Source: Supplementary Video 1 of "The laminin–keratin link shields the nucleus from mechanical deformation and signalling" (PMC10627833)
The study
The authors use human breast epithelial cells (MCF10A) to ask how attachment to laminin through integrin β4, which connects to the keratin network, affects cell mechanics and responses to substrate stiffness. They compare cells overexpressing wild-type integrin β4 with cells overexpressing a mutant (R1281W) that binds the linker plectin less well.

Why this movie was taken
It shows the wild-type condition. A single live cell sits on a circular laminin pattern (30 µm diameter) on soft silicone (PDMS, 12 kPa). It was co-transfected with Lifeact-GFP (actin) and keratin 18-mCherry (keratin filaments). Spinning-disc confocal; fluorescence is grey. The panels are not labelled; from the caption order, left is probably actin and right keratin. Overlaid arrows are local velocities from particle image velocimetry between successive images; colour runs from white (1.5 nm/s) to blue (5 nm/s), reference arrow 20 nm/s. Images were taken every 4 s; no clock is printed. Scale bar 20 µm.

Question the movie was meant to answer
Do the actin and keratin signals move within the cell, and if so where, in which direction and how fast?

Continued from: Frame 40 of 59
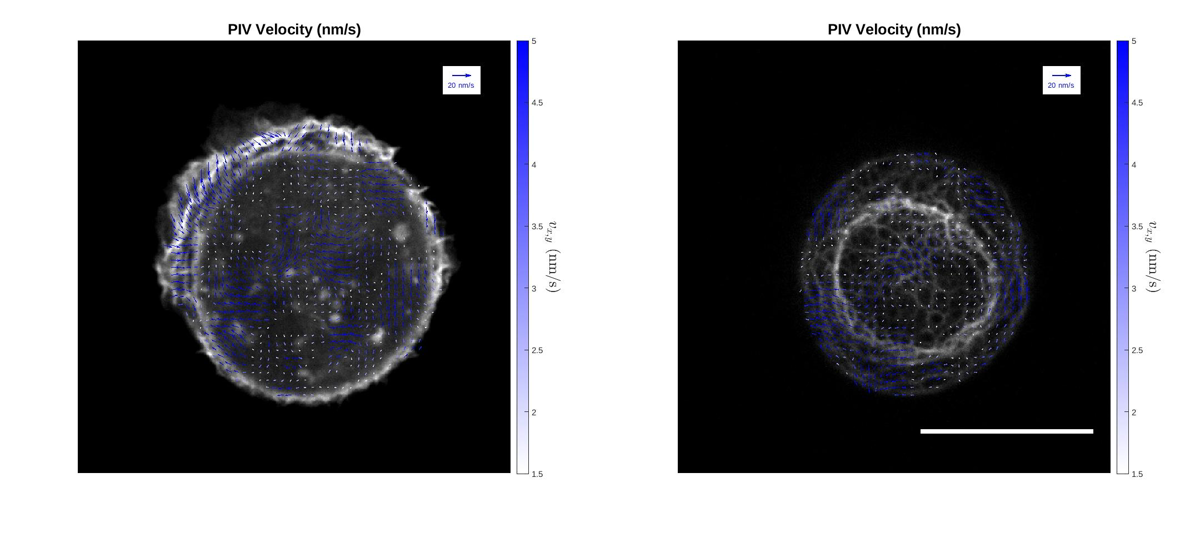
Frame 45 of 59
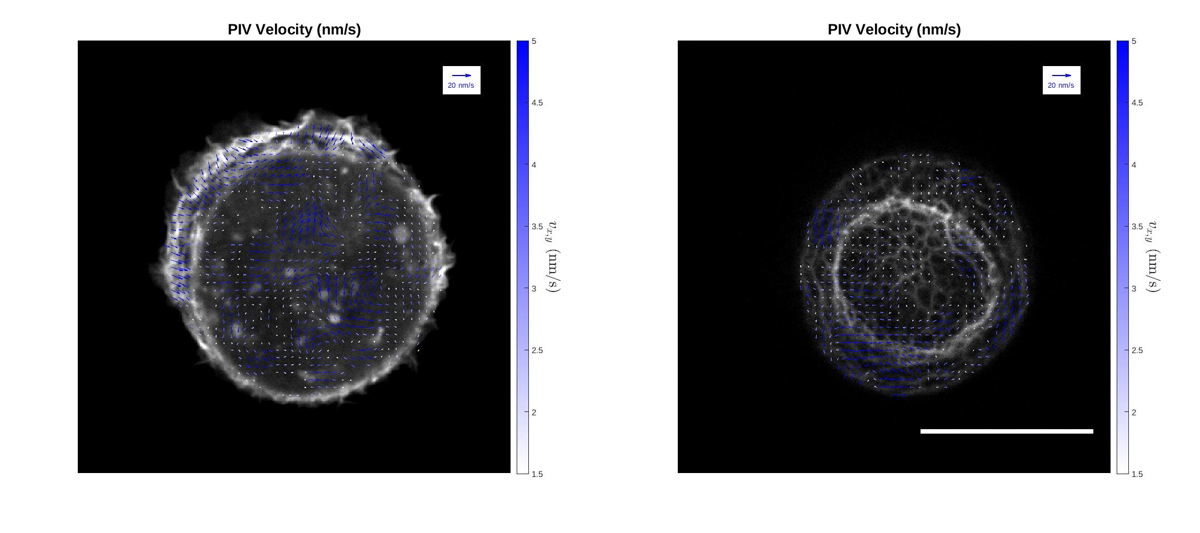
The upper-left veil dims and begins to shrink back while the fold behind it keeps creeping outward in the displayed order. Arrows on the left flank stay inward in every interval at roughly 10–20 nm/s; those at the upper left slant along the margin about 8 s in, turn inward again, then shorten. A bright strand sharpens at the inner edge of the left flank, where arriving actin is probably bundled if the true direction is inward.

At the top, the fringe draws up into a small peak that grows over roughly 12 s, probably a raised fold carried along by the moving actin. Spikes on the upper right rim lengthen and curve. Edge-parallel arrows return on that side but fade again, so sliding cortex remains unsupported.

The lower-right actin cluster dims and thins in place as velocity patches reorient, again favouring turnover or focus over transport.

Keratin's fast patches spread through the left web and inner mesh about 12 s in, then shrink, although left-flank arrows stay inward throughout, so these bursts do not follow actin in step. The slow displacement does show a relation: after nearly 3 min the outer web beneath the top and upper left lies about 0.7 µm nearer the margin and the ring there 0.3–0.4 µm, about the distance moved by the inner border of the actin arc. The central mesh has hardly moved.

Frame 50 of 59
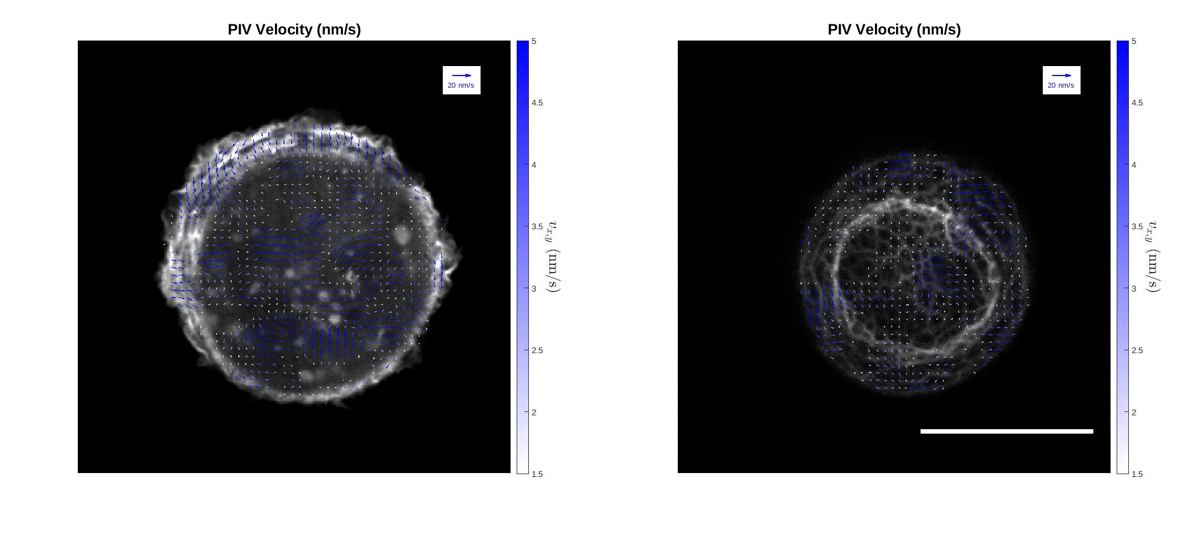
The last of the upper-left veil collapses, with the actin edge there falling back by about 1.5 µm within roughly 12 s. This is much faster than the outward creep that preceded it. If the images run backward, the true sequence is a quick protrusion followed by slow withdrawal, which is how ruffles usually behave. Arrows extend along the top of the arc: the small peak flattens into a low, rounded veil within about 12 s, while inward arrows appear from roughly 8 s and run across much of the top by the end, about 10–20 nm/s. The upper-left arrows continue, and the left flank slackens in part before recovering. Ruffles there form parallel bright strands, probably successive folds travelling one behind another.

The curved upper-right spikes shorten, while the right margin bulges a further half micrometre.

A small actin cluster right of the centre brightens slightly in place over the last 8 s, through local assembly or entry into focus, while velocity patches still reorient.

Keratin's fast patches move from the outer web to the right inner mesh, then also the upper-right web. This does not track the strengthened arrows at the top, so the patches give no sign of tight coupling, whatever the slow web shift means.

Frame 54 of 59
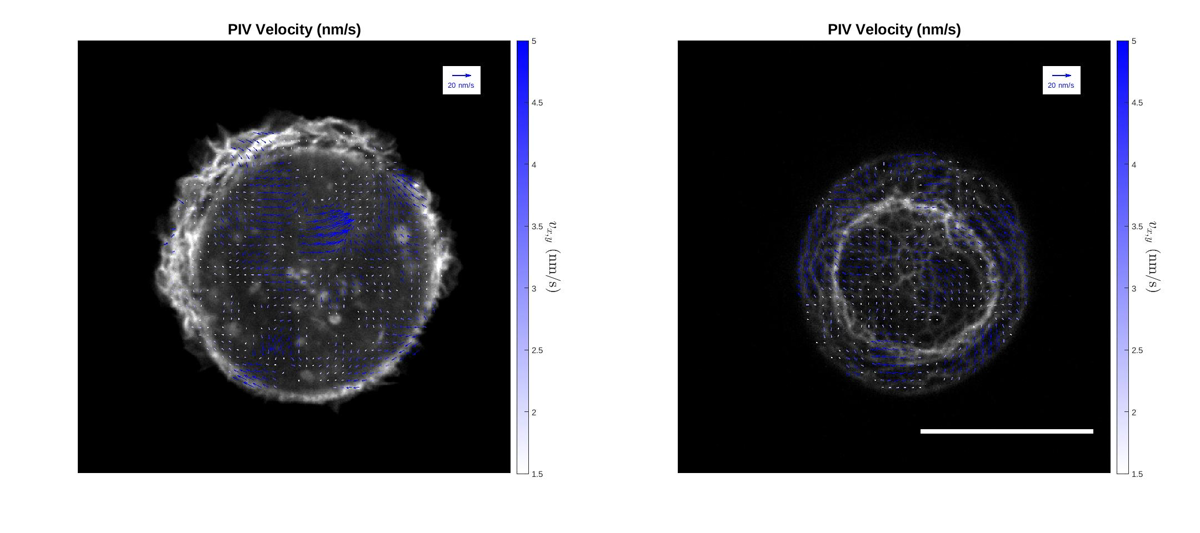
The cell's actin folds keep moving although the velocity arrows lose their order over most of the ruffled arc. Inward arrows vanish first from the left flank, within about 8 s, then thin out at the upper left, and the top right holds roughly 10–20 nm/s until the last interval. Across the same intervals the folds still slide outward in the displayed order at about 40–60 nm/s, without slowing at the top or upper left, so the flow has not stopped. Meanwhile the parallel strands loosen into a tangle of loops, with spikes fanning out at the upper left and top; such rapid reshaping probably defeats the velocity measurement.

Above the centre, a patch of rightward arrows appears about 8 s in and strengthens over three intervals to roughly 20 nm/s. No distinct actin structure visibly moves there, so cortical flow is unproven. The cluster right of centre fades in place, while a pair of central puncta begins to brighten.

Keratin's fast patches occupy most outer-web sectors by the end, when the edge arrows are weakest. Because actin itself keeps moving, this mismatch says little about coupling. The slow displacement of the web toward the ruffled margin has levelled off at about 0.7 µm beneath the top.

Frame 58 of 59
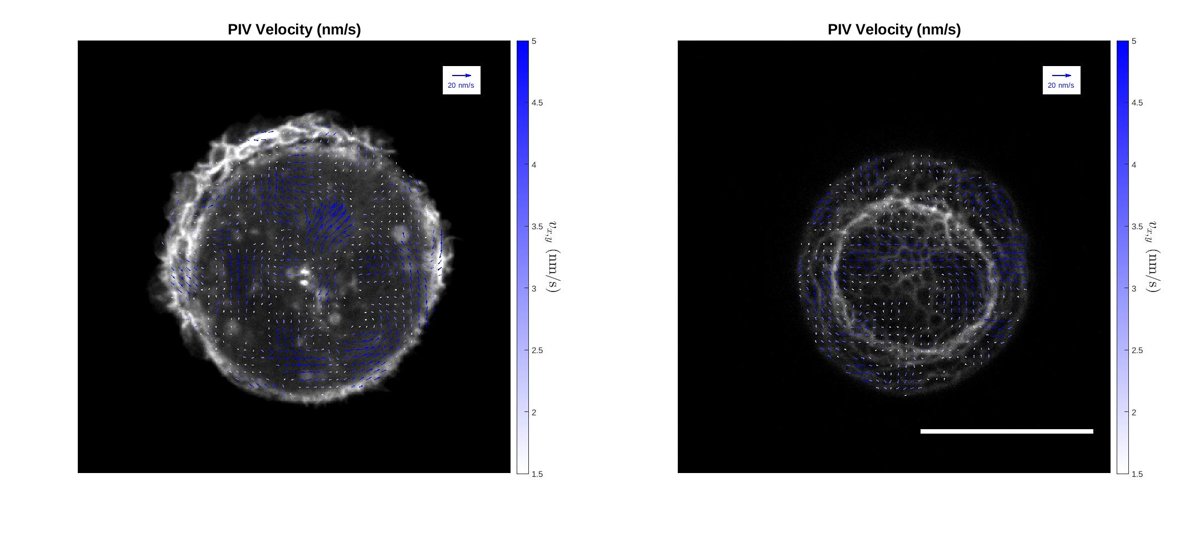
The cell keeps its peripheral actin moving while the arrows fail to regain an ordered inward pattern. Upper-left arrows instead run largely along the margin, flare twice at roughly 10–20 nm/s and are weak by the end, and the left flank shows only short-lived patches. The folds nevertheless continue outward in the displayed order at about their earlier rate. The tangled loops at the top open into a coarser mesh beneath a faint veil, so the margin keeps remodelling, and this complexity probably scrambles the velocity vectors.

The strong rightward patch above the centre collapses within 4 s, then returns about 12 s in with a changing direction, which weakens the case for cortical flow. The pair of central actin puncta brightens steadily in place, and a strand extends from it, probably through local assembly or entry into focus. The lower-right cluster has nearly gone.

Keratin's faster motion crosses the inner mesh, but the mesh keeps its pattern. Over nearly 4 min the web beneath the top and upper left has moved about 0.7 µm toward the margin in the displayed order, an average of about 3 nm/s, and the ring there 0.3–0.5 µm, while the far side has moved 0.1–0.3 µm inward. Keratin thus has a slow, lasting displacement that its fluctuating arrows do not reveal.

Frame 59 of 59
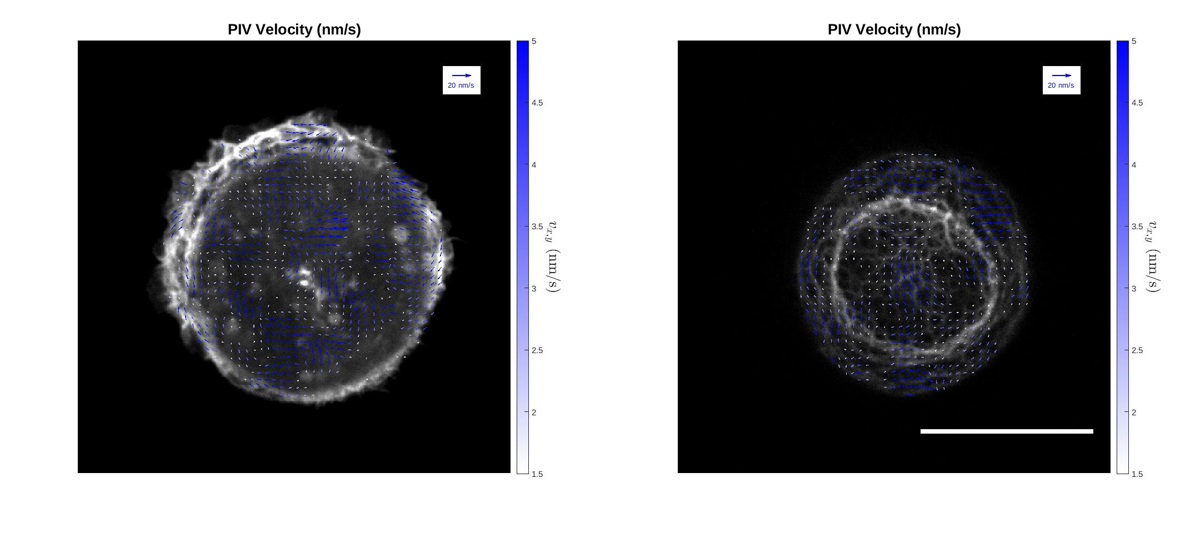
The cell ends the displayed movie with its actin folds still creeping outward as shown, while arrows on the upper left and left flank stay short or run along the margin. The open mesh at the top draws into narrower strands within these 4 s, probably as ruffles fold or compact, and arrows there run mainly along the edge. A fast patch inside the upper-right rim recurs, having been present on and off since frame 54, but its direction is not constant enough to show sustained flow.

The patch above the centre turns from obliquely outward to rightward, and the lower-right patch disappears. The central puncta hold position, so interior actin still shows no steady transport.

Keratin's fast motion shrinks to a small central patch in the inner mesh and strengthens in the upper-right web, near the faster actin. This one coincidence could reflect coupling or a shared focal shift. The ring keeps its shape. Only peripheral actin has shown rapid directed movement, and whether that is inward, as the arrows say, or outward, as displayed, depends on the order of the images; a reversed order remains the likelier reading.

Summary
This breast epithelial cell stays round on its laminin disc while it continually remodels its actin margin. Actin forms a thin rim and, along the top and left, a broad ruffled arc through which folds travel radially during the whole movie. The velocity arrows there point inward, but in the displayed order the folds move outward, at roughly 40–60 nm/s. The images therefore probably run backward, and the true movement is retrograde flow, likely driven by assembly and by myosin, which is not labelled. Veils extend slowly as shown and collapse abruptly; one spreads about 3 µm beyond the bright fold by 150 s and is gone by 190 s. The arrows falter on the left flank near 32 s and lose order from about 200 s, but the folds keep moving, so the late loss is a failure of measurement, not of flow. In the displayed order, interior clusters near the right and lower-right margin fade out in place while a central pair brightens. Keratin forms a ring, probably around the nucleus, with a stable inner mesh and an outer web that shifts slowly toward the ruffles as shown.

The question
Yes, both signals move. Actin moves radially in the top and left arc. The arrows give inward 10–20 nm/s (frames 1, 14, 33 and 45); tracked folds are faster and run outward as displayed. In the companion mutant movie folds and arrows agree on inward, so reversed image order is the likeliest explanation here, though an arrow sign error is possible. Interior actin shows no steady direction. Keratin arrows fluctuate without lasting direction, but the outer web beneath the arc moves about 0.7 µm over the movie, near 3 nm/s on average, and the adjacent ring 0.3–0.5 µm. This has actin's displayed direction and would be inward if the order is reversed. The far side shifts slightly the same way, so part is movement of the whole network. One wild-type cell cannot show what β4–plectin binding contributes.

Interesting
First, the keratin web and the inner border of the actin arc move together by a similar distance, while the central mesh hardly moves. Keratin may be dragged by actin, or the cell body may be shifting. In A431 cells keratin also moves inward, fastest at the periphery, and slowest when β4-positive hemidesmosome-like structures are present (PMC4805305). The displacement is clear; its cause is a guess. Longer recording with time stamps, comparing wild-type and R1281W β4 or blocking myosin, would test it.

Second, the keratin-free gap is 4–5.5 µm beneath the ruffles but about 1 µm opposite. Keratin might resist flow, or ruffles might overhang the laminin edge. The asymmetry is clear, the mechanism is not. Labelled laminin, Rac and RhoA biosensors, and keratin or plectin depletion would separate these.

Third, actin clusters turn over in place within one to three minutes. They could be adhesion-, endocytosis- or podosome-like sites, or structures crossing focus. Confidence is low. Fast z-stacks with vinculin, clathrin and cortactin would distinguish these.

